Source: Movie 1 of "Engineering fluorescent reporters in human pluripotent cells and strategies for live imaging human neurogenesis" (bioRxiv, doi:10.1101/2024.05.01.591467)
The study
The authors use piggyBac transposons to make human pluripotent stem cell lines carrying fluorescent reporters, differentiate them into neural tissue in culture, and film cell behaviour.

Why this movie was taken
It shows a spinal cord satellite micro-rosette, a small, flatter rosette (about 50 µm thick) that forms around a dissected and replated rosette, made from H9 human embryonic stem cells. There is no drug or mutation. Cells express pm-eGFP (green), which marks the plasma membrane and so cell outlines; nuclei are not labelled separately. The rosette centre is the apical side and the periphery is the basal side. Single panel. Methods for these rosettes: DeltaVision widefield microscope, 40x objective, 30-40 optical sections 1.5 µm apart, every 10 min, deconvolved and shown as maximum projections. The movie's exact age (day 13-14 or 18-19), total duration and scale are not stated; rosettes chosen for measurement were about 100-150 µm across. No clock is visible in the frames supplied.

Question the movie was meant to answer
How do the shape and position of individual cells change over time between the periphery and the centre of the rosette?

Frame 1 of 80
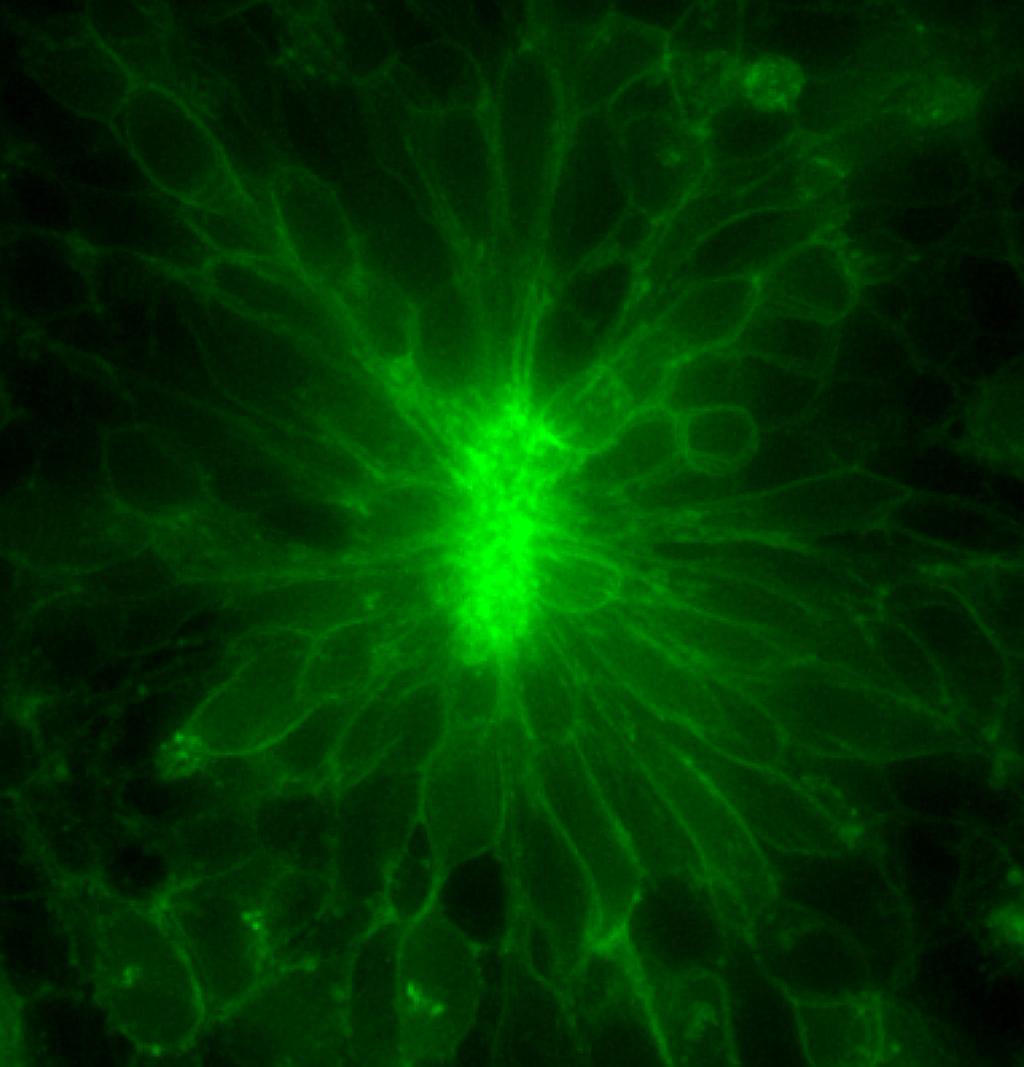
The rosette is a miniature neural tube: human spinal cord progenitors stand side by side as a polarised epithelium, their apical ends gathered around a shared centre and their basal processes reaching outward. The pm-eGFP outlines show long, thin processes converging on an elongated apical core, so the apical surface is probably a short slit rather than a point. The core is brightest because many narrow endfeet, probably with microvilli and cilia, pack much membrane into a small area, and the projection adds up their depth.

Each cell is slender except for a swelling, where the unlabelled nucleus most likely sits. These swellings lie at many distances from the centre, as expected of a pseudostratified epithelium. In other neuroepithelia, nuclei move basally for S phase and return apically in G2, and cells round up to divide at the apical surface; newborn neurons later withdraw their apical attachment and leave. The movie can test this by following cell bodies along the radial axis.

At the start, the rosette is already polarised and well organised. A few rounder cells lie against or near the core, candidates for mitosis, but one frame cannot show whether they will divide. Bright, granular rounded bodies at the periphery are probably dying cells or debris.

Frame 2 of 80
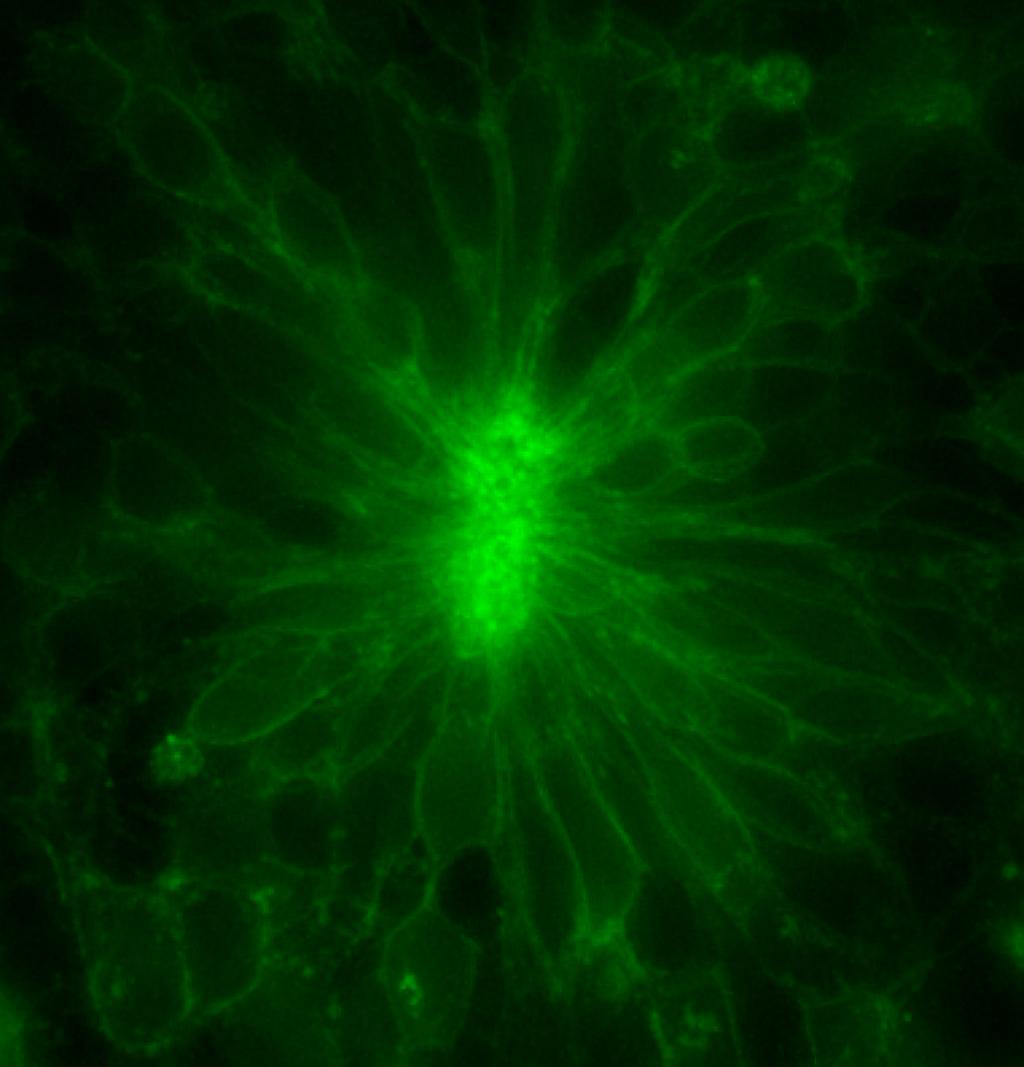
The rosette keeps its apical-basal order over this short step, probably about 10 minutes, while individual cells change shape within it. Beside the core, a nearly round cell body becomes an oval stretched along the radial axis, and its inner neighbour still lies between it and the apical surface. This could be a nucleus being squeezed or moved between crowded neighbours, but the cell's centre hardly shifts, so net migration is not shown.

The two rounded cells against the core lose their crisp outlines without any visible cleavage furrow or daughter pair. They may have flattened or moved in depth, but pm-eGFP is dimmer and blurrier across the field, so their mitotic status stays open. The core now resolves into a mesh with small dark gaps, probably the outlines of packed apical endfeet. Most larger basal cell bodies barely move, consistent with slow nuclear movement.

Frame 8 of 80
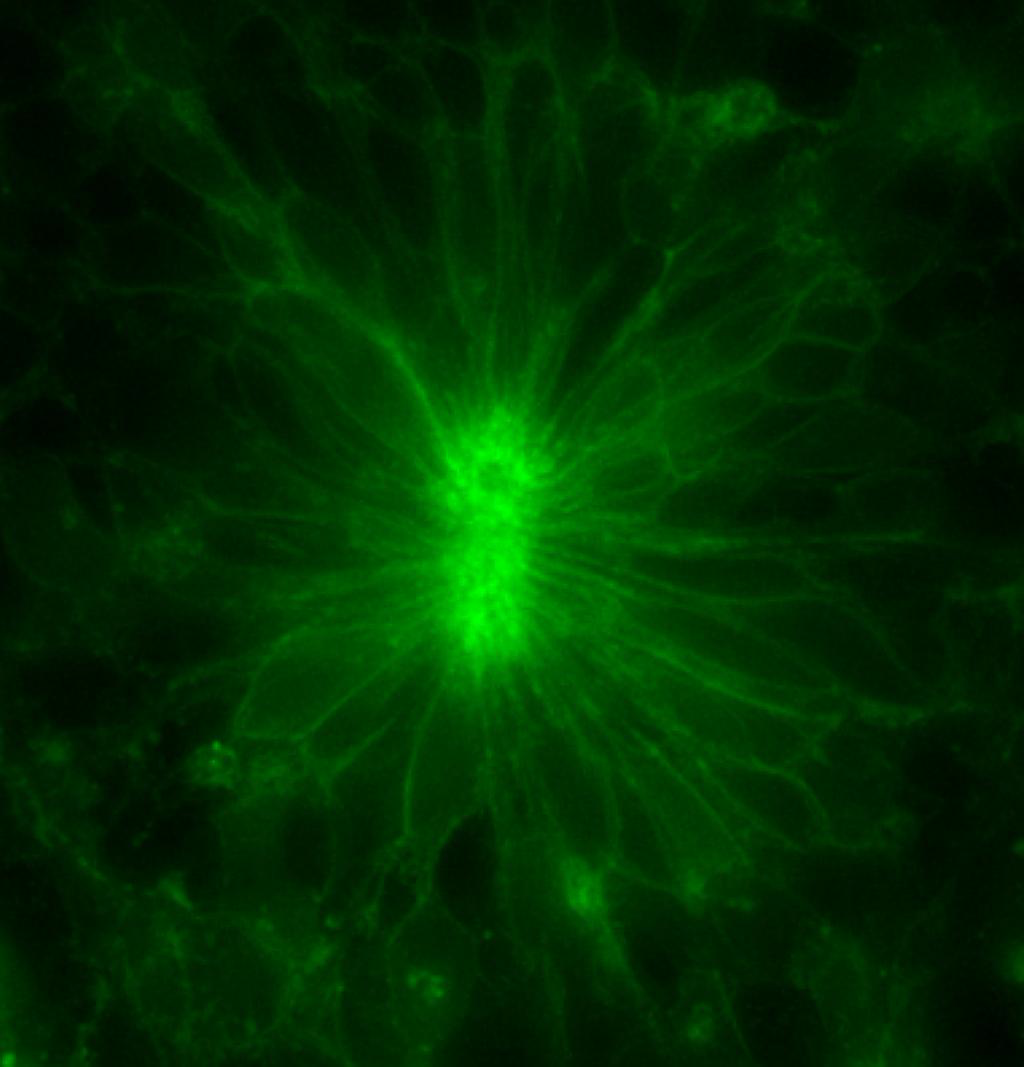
Several progenitors shift their cell bodies toward the apical core over about an hour, if the 10-minute interval applies, while the rosette's overall architecture holds. The clearest is a long flask-shaped cell on one side of the core: from frame 3 its basal end is rounded and well out toward the periphery, and by frame 8 that end has moved a little inward while the body has broadened close to the endfeet. On the opposite side of the core's far end, a large oval body draws in its basal end and widens apically, and a neighbouring flask retreats from its basal side, leaving a longer thin tail and a larger dark gap behind it. Attached cells whose contents move inward would look like this, so it fits apical nuclear migration. In other neuroepithelia, actomyosin or microtubule motors drive this in G2, but crowding by neighbours could also push nuclei, and the nuclei are unlabelled.

The oval beside the core loses its clear outline; it may have moved inward or changed depth, and no division is visible.

At one end of the core, a small dark gap gradually enlarges within a ring of bright apical membrane. This could be a lumen opening or an endfoot widening.

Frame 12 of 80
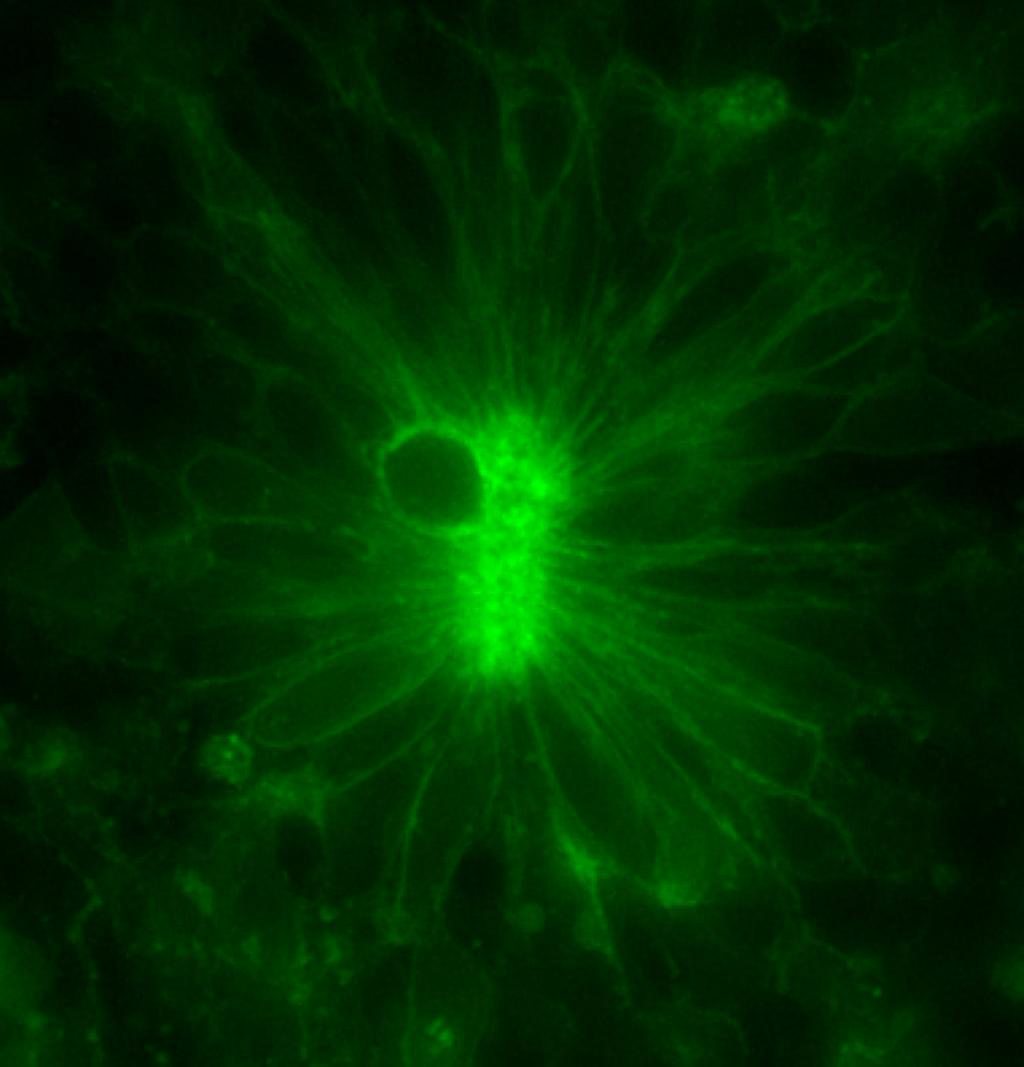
A progenitor completes its move to the apical surface and probably enters mitosis there. At frame 9 its body is still a long spindle pointing at the core, with its basal end far out; by frame 10 that end has jumped inward by more than a mitotic cell's width, and an oval body is pressed against the endfeet, capped on its basal side by ragged, bright pm-eGFP membrane with a strand trailing outward. Over the next two frames it widens toward a circle and the cap smooths into a rim. In the zebrafish retina, the fast apical nuclear run before mitosis lasts 5-30 minutes (PMC2791877), which suits one or two frames here. Rounding then probably comes from cortical actomyosin tension and osmotic pressure, as in other cells, with the folded membrane taken up into the cortex. With no furrow or visible chromosomes, a fluid-filled cavity remains possible; division would settle it.

The gap in the core shrinks and breaks up into a finer mesh while this body rounds up beside it, so neighbouring endfeet are probably being squeezed; it does not clearly seal.

The large oval cell at the flank narrows, especially basally, while its basal tip stays nearly in place.

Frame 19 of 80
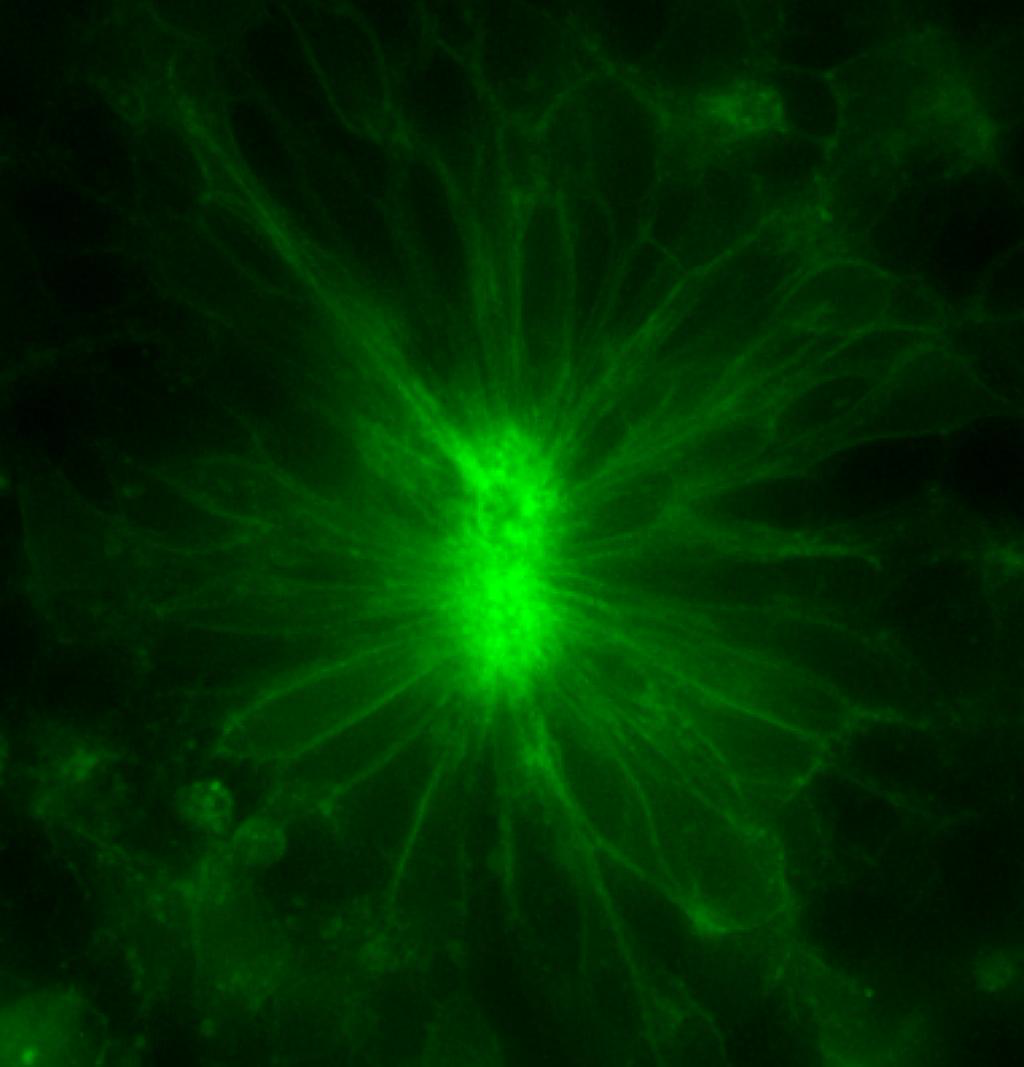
The apical progenitor divides, confirming the rounded body as a mitotic cell rather than a fluid cavity. It stays nearly circular through frame 14, then by frame 15 two smaller bodies share its place, separated by a bright pm-eGFP membrane. Cleavage therefore takes no more than about 10 minutes, if that interval applies. Both daughters sit side by side against the core, so the division plane runs roughly along the radial axis. In other neuroepithelia this lets both daughters inherit apical contact, but it does not settle their fates.

The daughters lose roundness at different rates. One quickly fades into a broader, less distinct shape; the other keeps a bright rim, shrinks, and is no longer distinct by frame 19. Probably both are elongating between neighbours as cortical tension falls, though a change in depth could contribute.

The large flank cell stays elongated and its basal end broadens again, weakening the earlier reading of steady apical nuclear movement. Across the rosette, another cell develops a rounded basal bulge, possibly holding its nucleus.

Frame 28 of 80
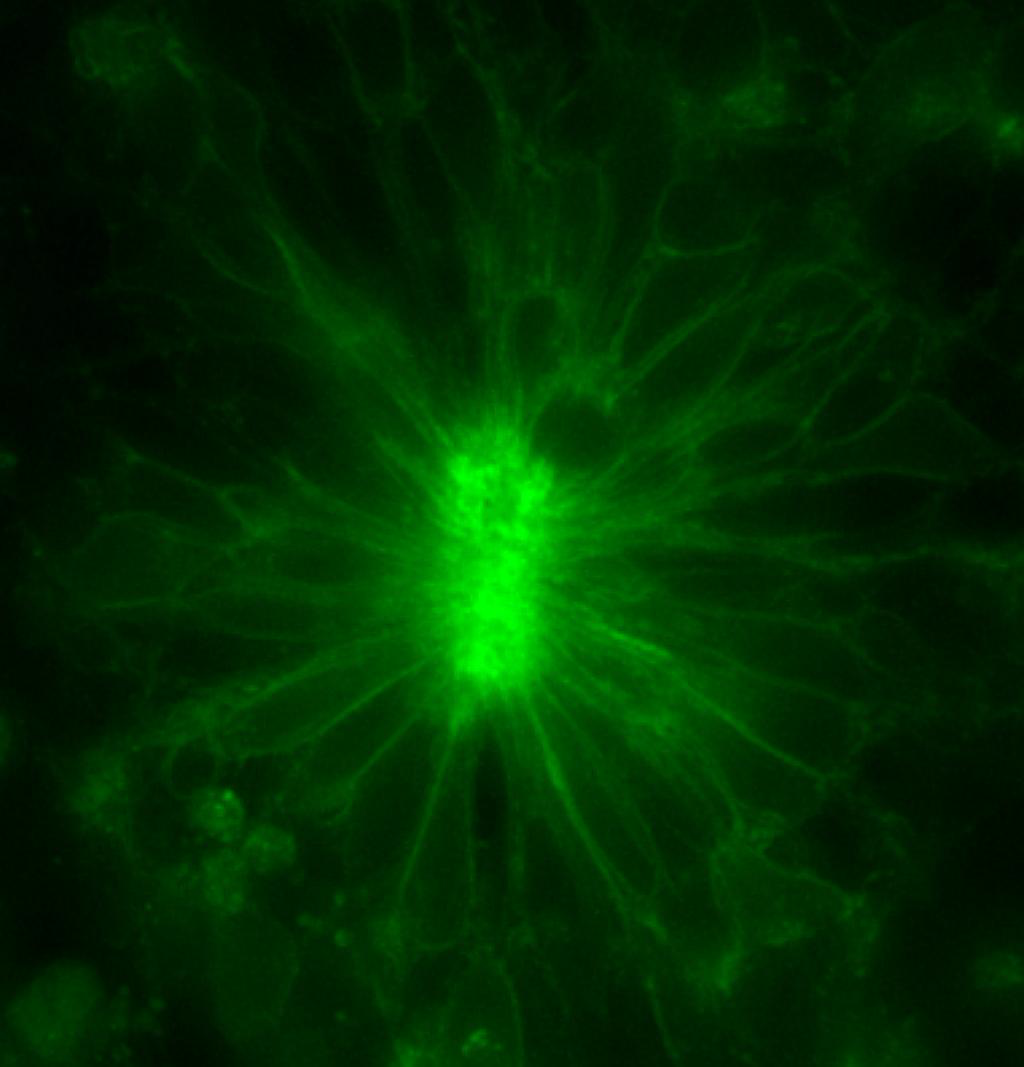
A second progenitor reaches the apical surface and is probably entering mitosis. A dark, radially stretched profile lies basal to one end of the core at frame 23; at frame 24 it is closer, and by frames 25-26 it sits against the endfeet. By frame 27 it is a distinct, nearly circular body, and it stays so at frame 28. Ragged pm-eGFP membrane caps its basal side, as in the first cell, perhaps its own basal process being drawn in or neighbours pushed aside as cortical tension rounds it. No furrow is visible yet. A smaller oval cell body sits just basal to it, possibly a nucleus in transit.

Nearer the other end of the core, an oval body sharpens by frames 24-25, then narrows and loses its outline by frame 28 without visible daughters. It never clearly reaches the core, so not every rounded swelling signals division; nuclear passage or a depth change fits.

The small gap at one end of the core is open again throughout, ringed by bright apical membrane. It narrowed while the first cell was round beside it and is wider now, so a persistent narrow lumen, or an endfoot that neighbours can compress, fits better than a single transient opening.

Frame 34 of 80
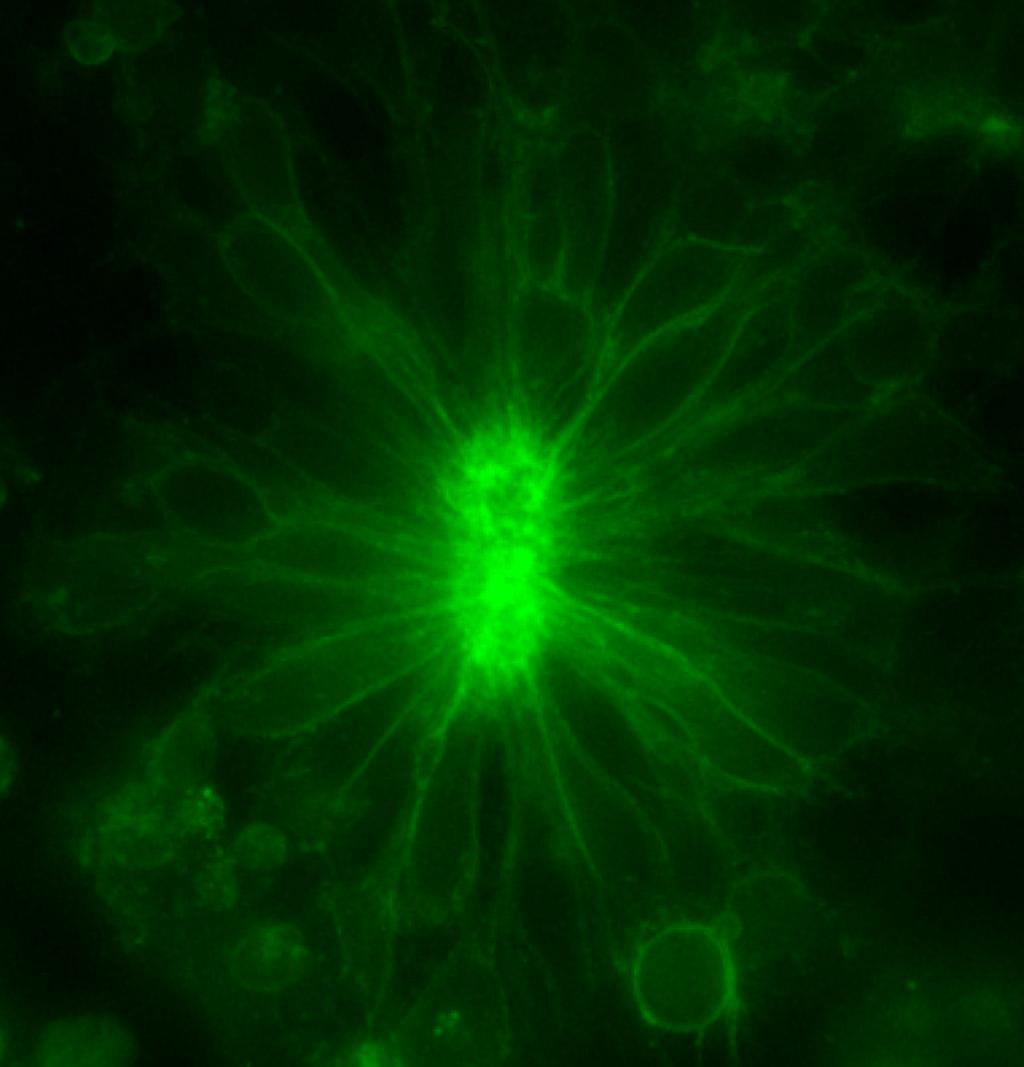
The second apical progenitor has probably divided, but its daughters are never seen side by side. Its round body is clearly smaller at frame 29 and gone from the core's edge by frame 30, where narrow radial membranes now fill the space. Quick cleavage followed by daughters elongating between neighbours would fit, as in the earlier division; moving out of depth could also explain it. The oval body just basal to it broadens but does not take over the vacated apical place, so no nucleus visibly moves in.

A different cell rounds up outside the basal periphery, far from the apical core. Its outline appears at frame 30, is still uneven at frame 31, and becomes a bright-rimmed circle by frames 33-34, with fine strands resembling retraction fibres and a small bleb beside it. This may be mitosis in a basal or neighbouring non-rosette cell, but swelling before death is possible; no furrow shows.

On the opposite flank, peripheral ovals become clearer, consistent with basal nuclei.

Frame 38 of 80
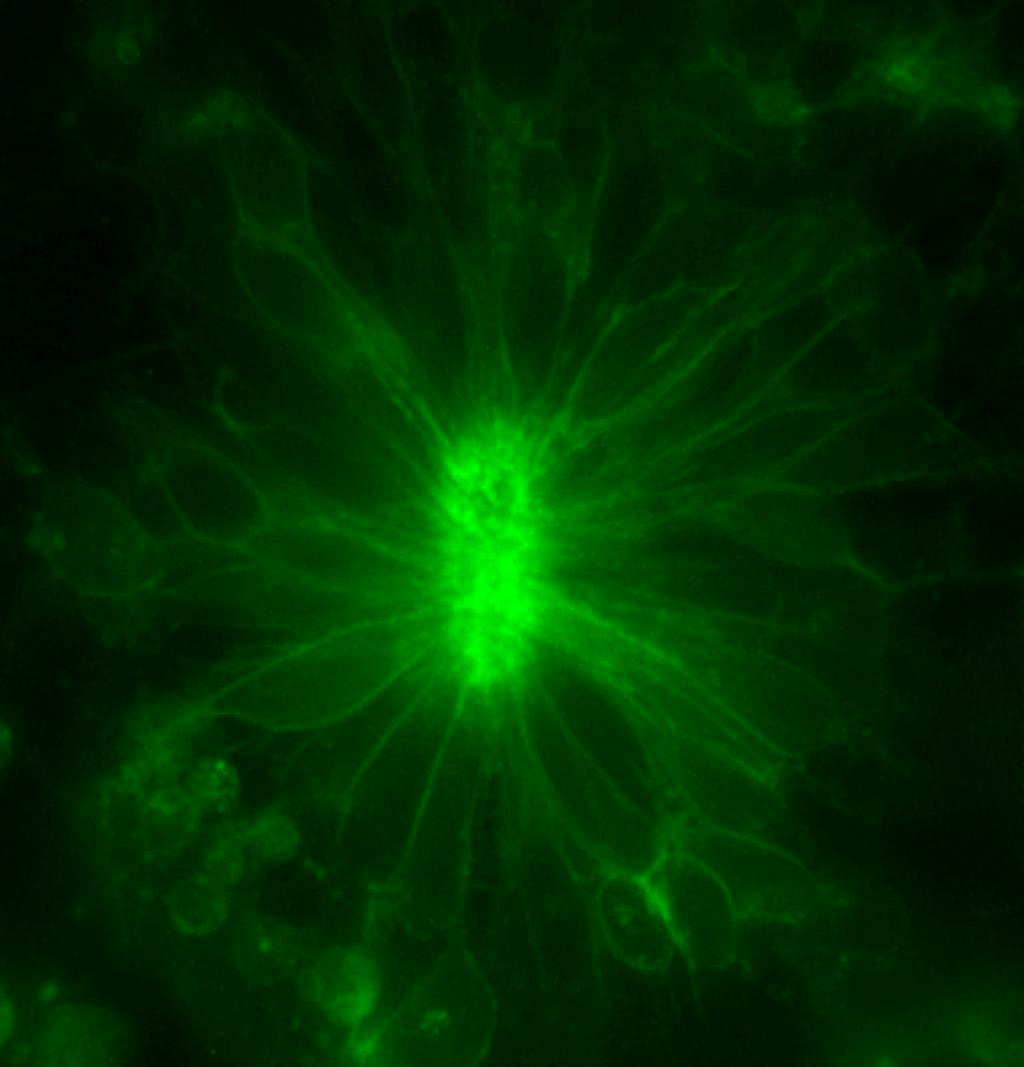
The rounded cell at the basal periphery divides, so its swelling was mitotic rounding rather than a prelude to death. One bright-rimmed circle at frame 34 gives way to two abutting outlines at frame 35, which become two separate rounded bodies by frame 36. By frame 38 the daughters are broader and less round, consistent with falling cortical tension, and the strong pm-eGFP signal where they meet probably reflects stacked or folded membrane. The pair also shifts slightly toward the rosette. Division here needs no visible place at the apical core, unlike the earlier one. The mother could be a basally dividing progenitor or a non-rosette neighbour; an apical attachment hidden by depth cannot be excluded.

Beside the core, another round body appears only at frame 35, leaves a faint remnant at frame 36 and is gone by frame 37. That suits mitosis ending quickly, but the first dividing progenitor stayed round for several frames, so movement through depth is equally plausible; no daughters are resolved.

